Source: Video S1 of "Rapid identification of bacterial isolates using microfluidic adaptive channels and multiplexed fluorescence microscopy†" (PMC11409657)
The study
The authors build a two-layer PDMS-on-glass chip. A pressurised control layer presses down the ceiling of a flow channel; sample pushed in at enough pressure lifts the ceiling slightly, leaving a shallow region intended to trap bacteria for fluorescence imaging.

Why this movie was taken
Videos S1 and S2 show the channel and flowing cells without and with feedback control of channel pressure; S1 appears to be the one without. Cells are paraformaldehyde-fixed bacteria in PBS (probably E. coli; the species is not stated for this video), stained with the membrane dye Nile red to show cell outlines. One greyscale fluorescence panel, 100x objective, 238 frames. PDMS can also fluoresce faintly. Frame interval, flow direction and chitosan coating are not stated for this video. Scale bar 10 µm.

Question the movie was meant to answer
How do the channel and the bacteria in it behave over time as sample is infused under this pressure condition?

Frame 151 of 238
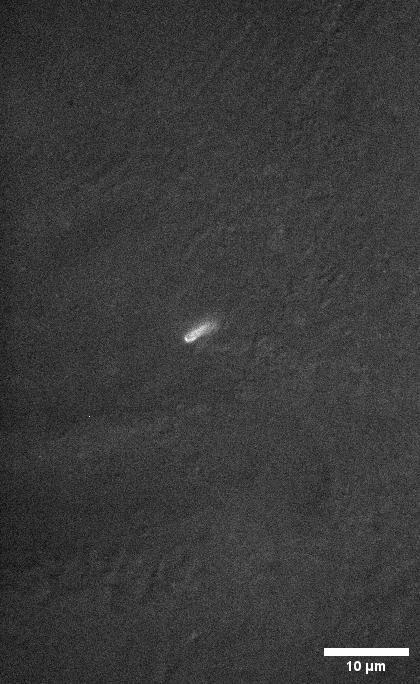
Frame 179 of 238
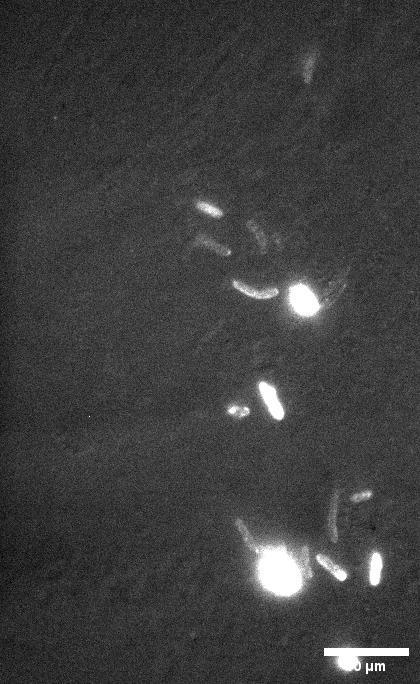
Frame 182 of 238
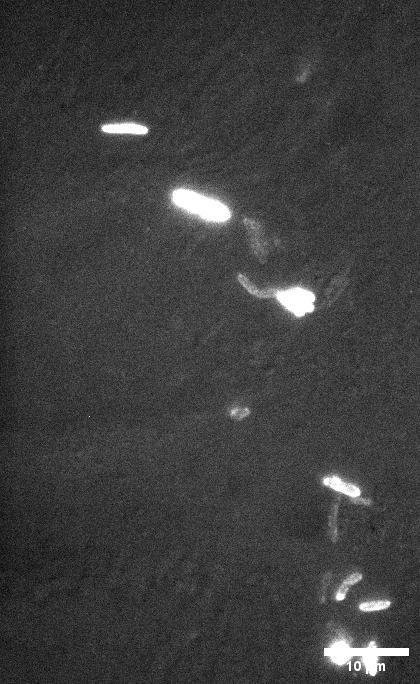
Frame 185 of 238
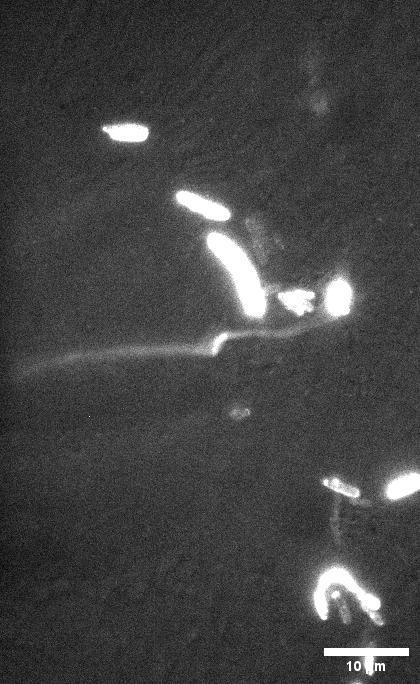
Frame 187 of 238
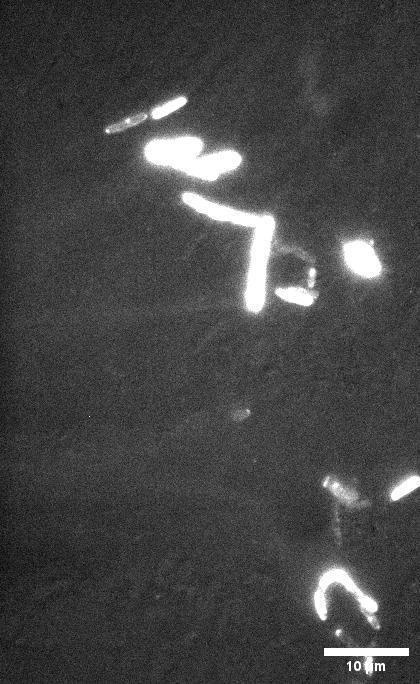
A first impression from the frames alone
Several tilted cells are sharp at the entry-side pole and blurred at the downstream pole, opposite to a simple narrowing wedge. Seen: the second resident stays sharp at its entry-side pole and blurred at the other from 149 to 156. The upper cell at 196-198 and the top cell at 177 look the same way round. Inference: if a cell stops because the ceiling narrows ahead of it, the leading pole should be gripped and the trailing pole should tilt into the deeper gap. The reverse suggests these cells are tethered by the upstream pole, like a flag, or have passed a local high point. Pole adhesion may therefore hold some cells, rather than gap height alone. Counterexamples exist: a dim cell at 177 and the half-blurred rod at 230 are sharp at the downstream end.

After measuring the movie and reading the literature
Too few tilted bacteria to show upstream sticking
In this movie only two clearly measurable trapped bacteria are sharp at the end facing the incoming flow, against one marginal case the other way, and the sharp end of neither stays fixed, so the images do not show that cells are held by a sticky upstream end.

The tests that would decide this, z-stacks and inert rods or uncoated glass, cannot be run on these files. What follows is a small count.

Bacteria pushed under a flexible ceiling should stop where the gap becomes too thin. The first reader saw several lodged cells sharp at the end facing the flow and blurred at the other, and suggested that they are stuck by that upstream end.

The half-sharp look is real in individual cells. The second lodged cell is 1.44 times wider at its downstream end in unsaturated frames, and a cell near the top 1.37 times, while the first lodged cell is nearly even. Drift does not explain this.

A shared direction is not established. Flow fans up and down across the field. Of ten cells catalogued in this movie, five are unsaturated and roughly aligned with local flow: two sharp upstream, one marginally sharp downstream, two near even. Only two of the reader's four examples survive: the upper-right cell lies across the flow, and the mass at 230 is an overexposed cluster. The companion movie does not settle it. One rod is measured sharp downstream; three look so by eye, but their automatic widths are clipped, merged or saturated and one has the opposite sign, and a few other entries lean the reader's way.

Movement gives weak evidence against a tether. In the second cell the sharp end swung about 3 um between frames 163 and 164 while the other end moved about half a micrometre. A second dim cell could mimic that. Earlier, both sides moved equally whenever pixels were unsaturated. In the top cell both ends moved by similar amounts, so it shows no fixed sharp end but no downstream pivot either.

The reasoning also has a gap. Focus tells how far a pole is from the focal plane, not whether it is gripped. A rod with its tail on the glass and its nose against the ceiling would be sharp upstream without sticking. That is inference.

The source paper already describes trapping by the gap followed by immobilisation on chitosan, no capture by coating with the ceiling open, and a channel that deforms with pressure; it does not discuss poles or tilt in what I read. One-pole attachment in flow is known in living Caulobacter through pili, which does not carry over to fixed cells.

The most likely account is ordinary: rods lodge at varied tilts in an uneven, moving gap. Upstream polar holding is not supported, though not excluded for single cells.

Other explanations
1) Upstream-pole adhesion, flag-like (about 12%). For: 2 qualifying cells sharp upstream; general adhesion to chitosan is reported by the paper, though coating is unstated here. Against: the sharp end is fixed in neither of the 2; in the second resident it swings about 3 um while the other end stays. Weak points of that test: a possible second cell, saturation before 152, and in the top cell both ends move equally.

2) A local high point of ceiling or glass passed by the cell (about 10%). For: rough texture. Against: no height map.

3) Purely optical: bloom, HILO shadowing, uneven bleaching (about 8%). For: many cells clip and fade. Against: the asymmetry persists in unsaturated frames while the first resident is even. Drift is excluded up to frame 166.

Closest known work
Nearest: PMC11409657 (opened), the source: gap trapping plus chitosan adhesion and ceiling deformation. It does not treat pole focus. PMC4873973 (opened, passages): E. coli held between glass and a pressurised PDMS membrane, imaged in HILO; cells are flattened; no polar tilt in the passages read. PMC6581867 (opened, passages): live Caulobacter hold by one pole and stand upright in flow through active pili; these cells are fixed. PMC6274349 (abstract only): filamentous E. coli under shear on adhesive surfaces. Left as new: only that individual trapped rods may be half in focus, with no established direction or cause.

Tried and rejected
Automatic segmentation with pole widths and edge slopes fails on merged cells. The 22-cell catalogue has clipped, merged or saturated entries, including several s003 ones; those were not used as a count in either direction. Axial edge widths in a check were unstable in dim frames. A claim that s003 shows mainly the opposite tilt was dropped because the automatic widths do not bear it out. A claim that both sharp-upstream cells refute a tether by their motion was narrowed to one event in one cell. Duplicate frames and drift were tested. Searches (27-30, 35, 36) found no report of this tilt; open-access only.

